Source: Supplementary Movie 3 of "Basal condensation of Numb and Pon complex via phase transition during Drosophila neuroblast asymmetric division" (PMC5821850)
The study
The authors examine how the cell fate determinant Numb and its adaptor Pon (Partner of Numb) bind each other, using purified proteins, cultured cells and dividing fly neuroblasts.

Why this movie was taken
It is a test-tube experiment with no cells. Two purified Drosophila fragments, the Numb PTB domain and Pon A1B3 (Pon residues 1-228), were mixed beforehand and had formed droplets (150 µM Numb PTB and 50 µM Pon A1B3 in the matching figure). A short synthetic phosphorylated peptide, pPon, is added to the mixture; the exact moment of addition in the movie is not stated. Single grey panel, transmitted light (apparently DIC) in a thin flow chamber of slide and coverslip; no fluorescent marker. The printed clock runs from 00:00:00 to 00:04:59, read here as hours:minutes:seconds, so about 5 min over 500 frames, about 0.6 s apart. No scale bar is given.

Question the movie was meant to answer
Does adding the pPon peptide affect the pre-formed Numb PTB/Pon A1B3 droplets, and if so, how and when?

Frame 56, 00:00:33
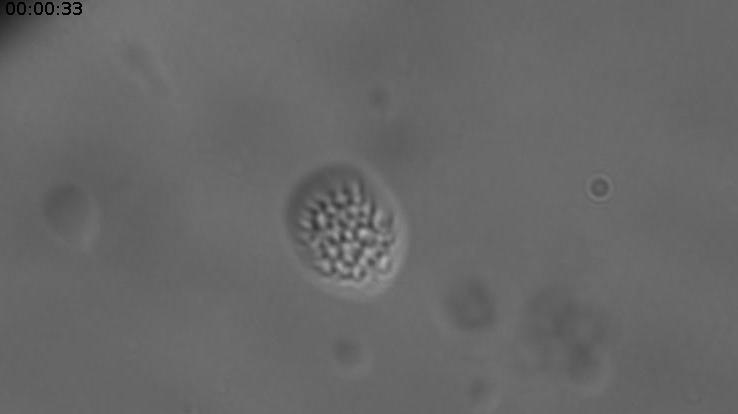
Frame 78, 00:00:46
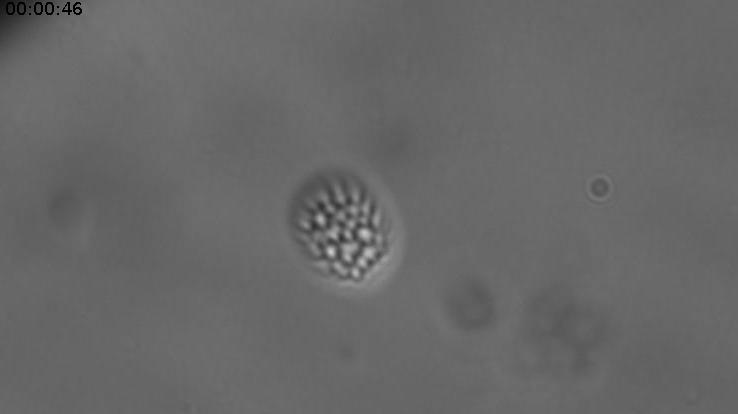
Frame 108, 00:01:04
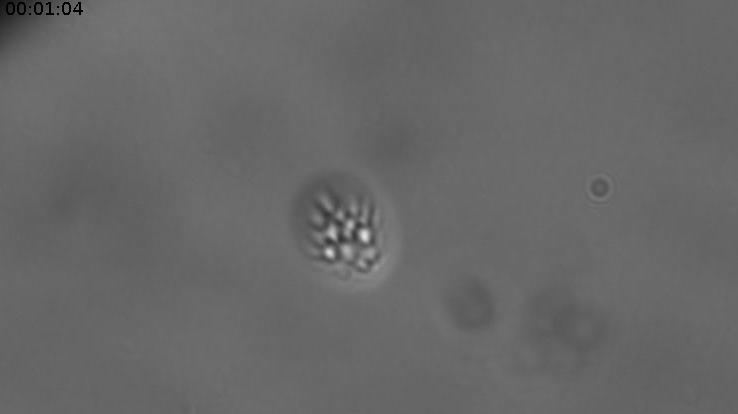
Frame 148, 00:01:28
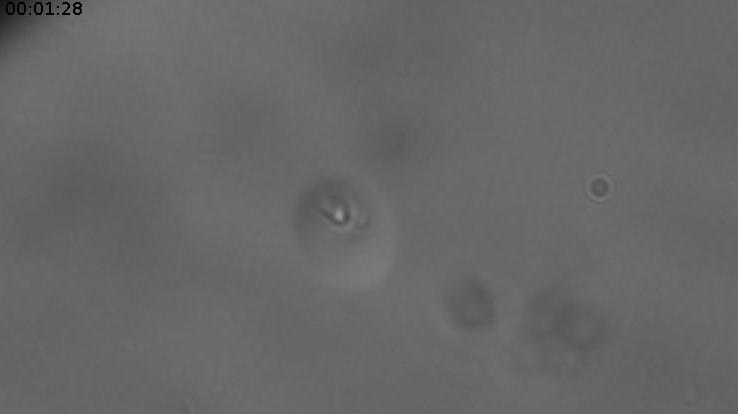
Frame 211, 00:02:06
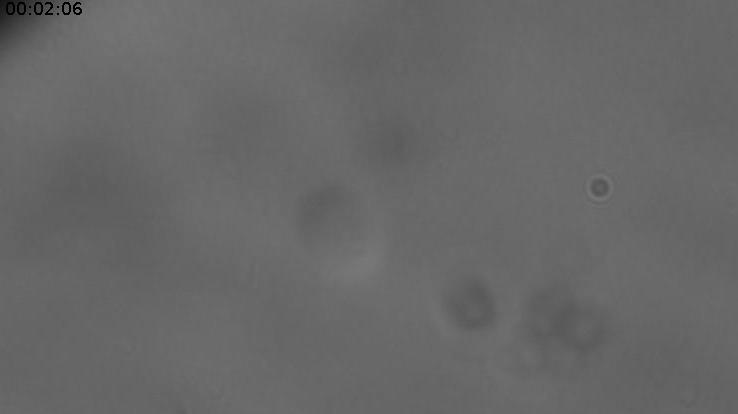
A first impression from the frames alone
A smooth body remains where the foam has vanished, suggesting that foam and smooth condensate occupied different layers. Seen: as pockets disappear between about 64 and 106 s, the vacated area takes on the same smooth shading as the rim, and one continuous outline remains. If pockets and walls spanned the full thickness, their loss should leave holes or background. Inference: pockets may have formed a layer above or below a continuous film. One possibility is that they sit at the glass, as local detachment of condensate from the coverslip, which would also explain why they barely move. Alternatively, walls dissolved and the remaining material flowed closed.

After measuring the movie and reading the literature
Dissolving protein droplet stays whole after bubbles vanish
In one large Numb/Pon protein droplet dissolved by a peptide, bubbles fill the droplet and then vanish, leaving a fainter but unbroken smooth dome that fades over the next minutes; the movie cannot tell whether the bubbles lay in their own layer or the droplet closed up behind them.

What cannot be tested comes first: this movie has no height information for the foam, and pocket depth cannot be read from its contrast. Whether foam and smooth condensate lay in different layers is therefore undecided.

The observation itself holds, for one droplet of 26 by measurement. The largest droplet becomes foamy between frames 25 and 26. The foam coarsens, clears mainly from the edge inward and is gone by frame 180. Focus and stage are steady in this period. The vacated ground is neither hole nor background. At frames 130-140 its shading ramp, about 0.27, is close to the clear rim (0.25-0.26) and to the droplet before foaming (0.27-0.29). Its roughness is near that of the intact droplet. Integrated shading gives one dome without a pit at frames 172 and 211, a little over 40% of its starting optical height at 170, which then fades. The core later becomes flatter or more dilute than the rim, so the two are not identical.

The inference to layers assumes that lost full-thickness pockets must leave holes. A liquid could flow into them. Evidence for flow is itself weak: the outline rounds by eye but circularity changes little and later falls. Pockets faded in place over about 2-11 s in 23 of 36 tracks, which suits shallow pockets, re-equilibration or closure. Their stillness does not show attachment to glass, since an edge that recedes by dissolving would also leave them still.

A left neighbour shows a few pockets and then a smooth body, but the automatic test misses it. In Supplementary Fig. 6f both foamed droplets later look smooth or mostly so, with the last pockets at an edge, against a general edge-first rule. Fig. 5c shows foam after 1,6-hexanediol, so foam is not special to the peptide. Viewed frames of three movies without peptide show none, though my texture control there was not clean, and no buffer-only addition exists.

The paper pictures these stages and describes only dispersion. The nearest opened work is PMC10275875: shrinking DNA droplets lose vacuoles at their interface and persist. PMC9908939 shows dilute droplets trapped by rapid composition change, more in larger condensates. What is left is a protein/peptide example of a known kind. A confocal stack through the foam would settle the layer question.

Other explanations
1. Stacked layers, pockets above or below a continuous film (the reader's reading). For: vacated ground never looks like background; in-place fading in 23 of 36 tracks. Against: no height information; pockets act as lenses. About 35-40%; part of the best explanation, and not separable from 2.
2. Spanning pockets closed by flow. For: fade times of about 2-11 s could suit capillary closure (inference; viscosity unknown); some rounding. Against: weak measured rounding; tracked pockets moved a median of about 3 px; without peptide, necks and corners persist for minutes in Movie 1. About 35-40%.
3. Local detachment from the coverslip (one form of 1). For: pockets almost still while the outline recedes. Against: an edge that dissolves inward without internal flow predicts the same stillness. Other condensates vacuolate without it. About 8%.
4. Pockets re-equilibrate in place (a way of losing pockets, compatible with 1). For: in-place fading; trapped droplets are removed in the model of PMC9908939 when the change is reversed. Against: pockets coarsen first, and there is no sign here that the change was reversed. About 15%.
5. Focus change, drift or splice. Against: a check. Below 3%.

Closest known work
PMC10275875 (opened, passages), the nearest: DNA droplets attacked by enzyme shrink and show vacuole growth and popping at the interface while the droplet persists; only certain larger droplets vacuolate; vacuoles are lighter and rise to the top, away from the glass. Same: shrinking droplet that survives vacuole loss. Differs: DNA and enzyme, repeated cycles over tens of minutes.
PMC9908939 (opened, passages): rapid composition change nucleates trapped dilute droplets, more in larger condensates; reversing it removes them in the model. Differs: RNA/PEG and G3BP1; no full dissolution by a competitor.
PMC4756681 (not opened, search opening only): repeated vacuolarization of coacervates in an electric field.
PMC11082165 (not opened, search opening only): droplets swim toward dissolving conditions.
Left as new: only the order foam, smooth unbroken cap, fading in a protein pair dissolved by a monovalent competitor peptide, in 1 movie droplet. No paper on this found in 8 searches.

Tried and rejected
Reading pocket depth by integrating the DIC signal: rejected, streaks and no closure inside foam; the fall of integrated peak between frames 120 and 145 is therefore not used. Predicting the cap from the rim alone at frames 60-100: no clear rim left by a conservative mask. Gradient-mask outline after frame 150: failed on low contrast, values at 160 and 190 discarded. Texture in Movies 1 and 2 as a negative control: not used, because 3-49% of the chosen boxes exceeded threshold without background subtraction and pre-foam main frame gave 0; their difference was not resolved. Droplet-by-droplet texture: finds the large foam, misses the few pockets in the left neighbour. Focus, splice, drift: rejected.

